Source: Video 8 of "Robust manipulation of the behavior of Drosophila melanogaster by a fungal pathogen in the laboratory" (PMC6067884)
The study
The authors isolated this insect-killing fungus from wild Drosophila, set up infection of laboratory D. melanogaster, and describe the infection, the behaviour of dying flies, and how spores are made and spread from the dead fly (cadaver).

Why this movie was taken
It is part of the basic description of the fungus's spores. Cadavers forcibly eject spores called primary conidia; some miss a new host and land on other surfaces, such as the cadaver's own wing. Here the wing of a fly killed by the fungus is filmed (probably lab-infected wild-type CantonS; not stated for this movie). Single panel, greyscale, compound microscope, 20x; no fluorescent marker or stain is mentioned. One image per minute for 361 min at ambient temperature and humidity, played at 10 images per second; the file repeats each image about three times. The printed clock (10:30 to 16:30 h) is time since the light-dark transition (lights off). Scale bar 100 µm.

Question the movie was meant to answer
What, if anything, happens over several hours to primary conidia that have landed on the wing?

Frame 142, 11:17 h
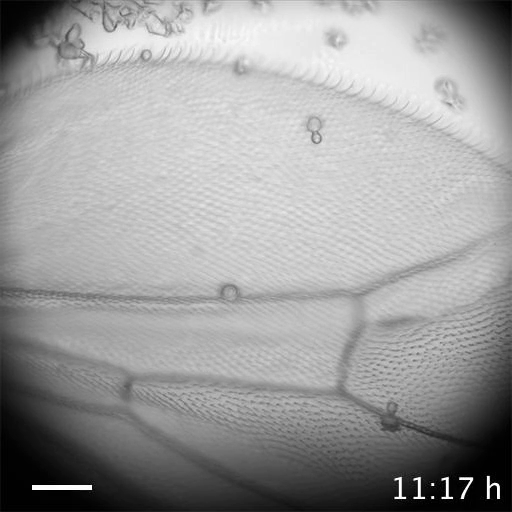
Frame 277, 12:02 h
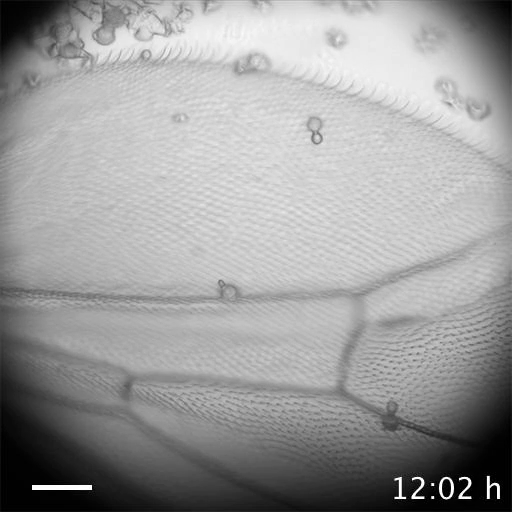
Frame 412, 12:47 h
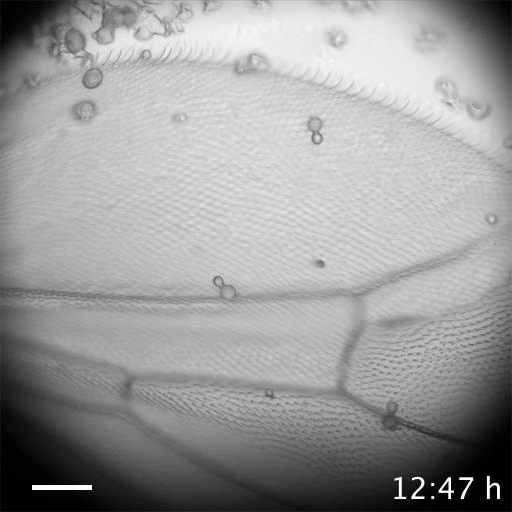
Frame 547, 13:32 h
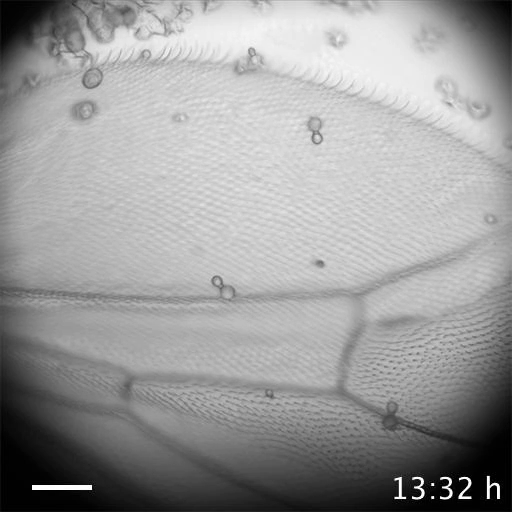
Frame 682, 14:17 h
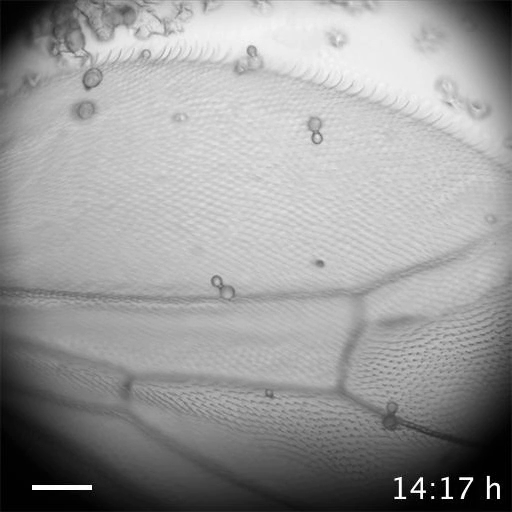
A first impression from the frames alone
Spore survival seems to follow the kind of wing surface: those on veins or marginal hairs stay turgid, those on flat membrane collapse. Seen: the long-vein and distal-vein conidia keep rounded buds to 16:30. The marginal-hair conidium keeps its shape and is the only one seen to launch. A small round body lodged in the hairs since about 11:10 looks unchanged for over 5 h. On flat membrane, the broad-cell pair (15:51) and the inside-margin pair (16:15) both collapse, the inside-margin neighbour shrinks to a dim disc without budding, and the small 11:18 body flattens within about 30 min. The notes treat these as separate fates. Inference: the substrate may set water balance. Hairs lift spores off the cuticle, veins may retain fluid, and the membrane with its fine hairs may wick or dry spores. The sample is very small, and one shrunken small body near a posterior vein is an ambiguous case.

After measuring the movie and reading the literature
Spore fates on a wing: substrate pattern unproven
On one dead fly's wing two budded fungal spores lying on flat membrane suddenly crumpled while two on veins stayed round and one among edge hairs fired its daughter spore, but with only six spores, several counter-examples and no drying before the collapse, this does not show that the kind of wing surface decides survival.

Spores of this fungus that miss a new host can make a smaller spore and fire it again. The first reader proposed that on a dead fly's wing the resting place decides the outcome: spores on veins or edge hairs stay plump, those on flat membrane collapse. The test this needs, many wings at known humidity, cannot be run here, and the one mechanism check that can be run came out against it.

For the six large spores followed, the fates are as described. Two of two on veins are still round at 16:30. The one at the hairy margin loses its bud at about 16:28, and a body of the same size appears beyond the wing in the same image, a clear launch. Two of two budded pairs on membrane crumple, at about 15:51 and 16:14, and a neighbour fades without budding.

Six spores sorted after the fact give p = 0.10. Other bodies cut against the pattern. Three at the hairy margin are crumpled when first seen or on arrival. The small body touching the posterior vein shrinks more than any on membrane. The one in the hairs shrinks about 10% in diameter rather than staying unchanged, though it shrinks least. Some small bodies may not be spores.

Nor do the membrane pairs look dried before they fail. Measured alike, the inside-margin primary holds 25 µm while its bud is still growing, and the broad-cell primary shrinks about 6%, less than the long-vein primary at roughly 10%. Then each folds within one image. This looks like sudden pressure loss, an inference. The broad bud's outline lingers, blurred, so it failed in place. The inside bud vanishes from its place, so a launch out of view cannot be excluded, though no landing is seen. Gradual decline of the neighbour and of three membrane small bodies could still be drying.

Both collapses and the launch fall within about 37 minutes, somewhat more bunched than chance (0.04-0.05, tested afterwards), a weak hint of a shared factor. Humidity was not recorded.

The source paper reports only that secondary spores form on the wing; Figures 1-3 follow no wing spore. The nearest paper I opened describes emptied ghosts, launch at about 4 h and an unsettled role for humidity. I found none comparing wing veins, hairs and membrane.

Judgement: real fates, unproven association, substrate cause not supported; about 8-10% that it is true.

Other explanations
1. Surface type sets water balance (first reader). About 10%. For: 3/3 against 0/3 conidia; hair-lodged body shrinks least of five small bodies. Against: posterior-vein body shrinks most, crumpled margin bodies, no pre-collapse drying, p = 0.10.

2. One or both collapses are discharges out of the field, with the primary folding up. About 17%. For: the inside pair's bud is gone from its place at frame 1035 and the remnant tapers towards where it joined; published launch times, mostly about 4 h and as late as 9-10 h, fit; bunching with the true launch. Against: the one certain launch leaves an outlined primary with a small stub; the broad bud's outline lingers, blurred, in place at frames 963-965; no landing in the field; the inside bud had only just reached full size.

3. Puncture by wing hairs. About 3%. For: nanopillars can rupture Aspergillus spores. Against: pairs intact for 3.7 to over 5 h; that effect needed a wettable surface.

4. Focus, illumination or side-of-wing artefact. About 5% for the pair collapses, more for the out-of-focus neighbour. Against: local events, drift below 0.3 px.

Doubt on the tally: two small bodies arrive in the same image as a large off-wing conidium (11:10, 11:18), so some may be ejected droplets; their rings, mostly 15-17 µm, match buds of 14-16 µm. Identity is open.

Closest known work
Nearest: PMC8588673 (opened; Entomophthora review). Primaries empty into secondaries and leave ghosts; secondaries fire by papillar eversion, mostly about 4 h after primary discharge and as late as 9-10 h; the halo may keep the conidium hydrated; humidity effects are disputed. Same: budding, emptying, launch, water dependence. Left as new: two budded pairs collapsing within one image, and the untested idea that wing relief matters.

PMC6023544 (opened; Neozygites on leaf discs): conidia formed at 90% humidity, attributed to a moister boundary layer than on slides. Same idea of a surface setting moisture; other fungus, living leaf, sporulation not collapse.

PMC9864238 (opened): wing-like nanopillars rupture Aspergillus spores when hydrophilic, not when hydrophobic. Synthetic surface, other fungus.

PMC4596840 (abstract opening only): wing hairs direct water shedding; no fungus.

PMC6067884 (source, opened).

Searches 18-22, 27, 28 returned, by title and opening, no paper comparing spore fate on vein, hair and membrane.

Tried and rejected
Drift, illumination and repeated images as causes: rejected; large jumps at frames 3-7 are a start-of-file artefact in every region. Landed daughters at the two collapses: none, while the same method finds the 16:28 landing. Bud age as sole cause: rejected by the distal-vein pair. Progressive drying before collapse: tested with one ring method on membrane and vein pairs, came out against it; that fit hit its lower limit for young or lost buds (10.0 µm) and for crumpled remains, so only intact phases are used. An earlier radial fit failed on the broad bud and inside primary, and the ring fit failed on the posterior small body (6.7 µm). Other movies cannot test the claim.

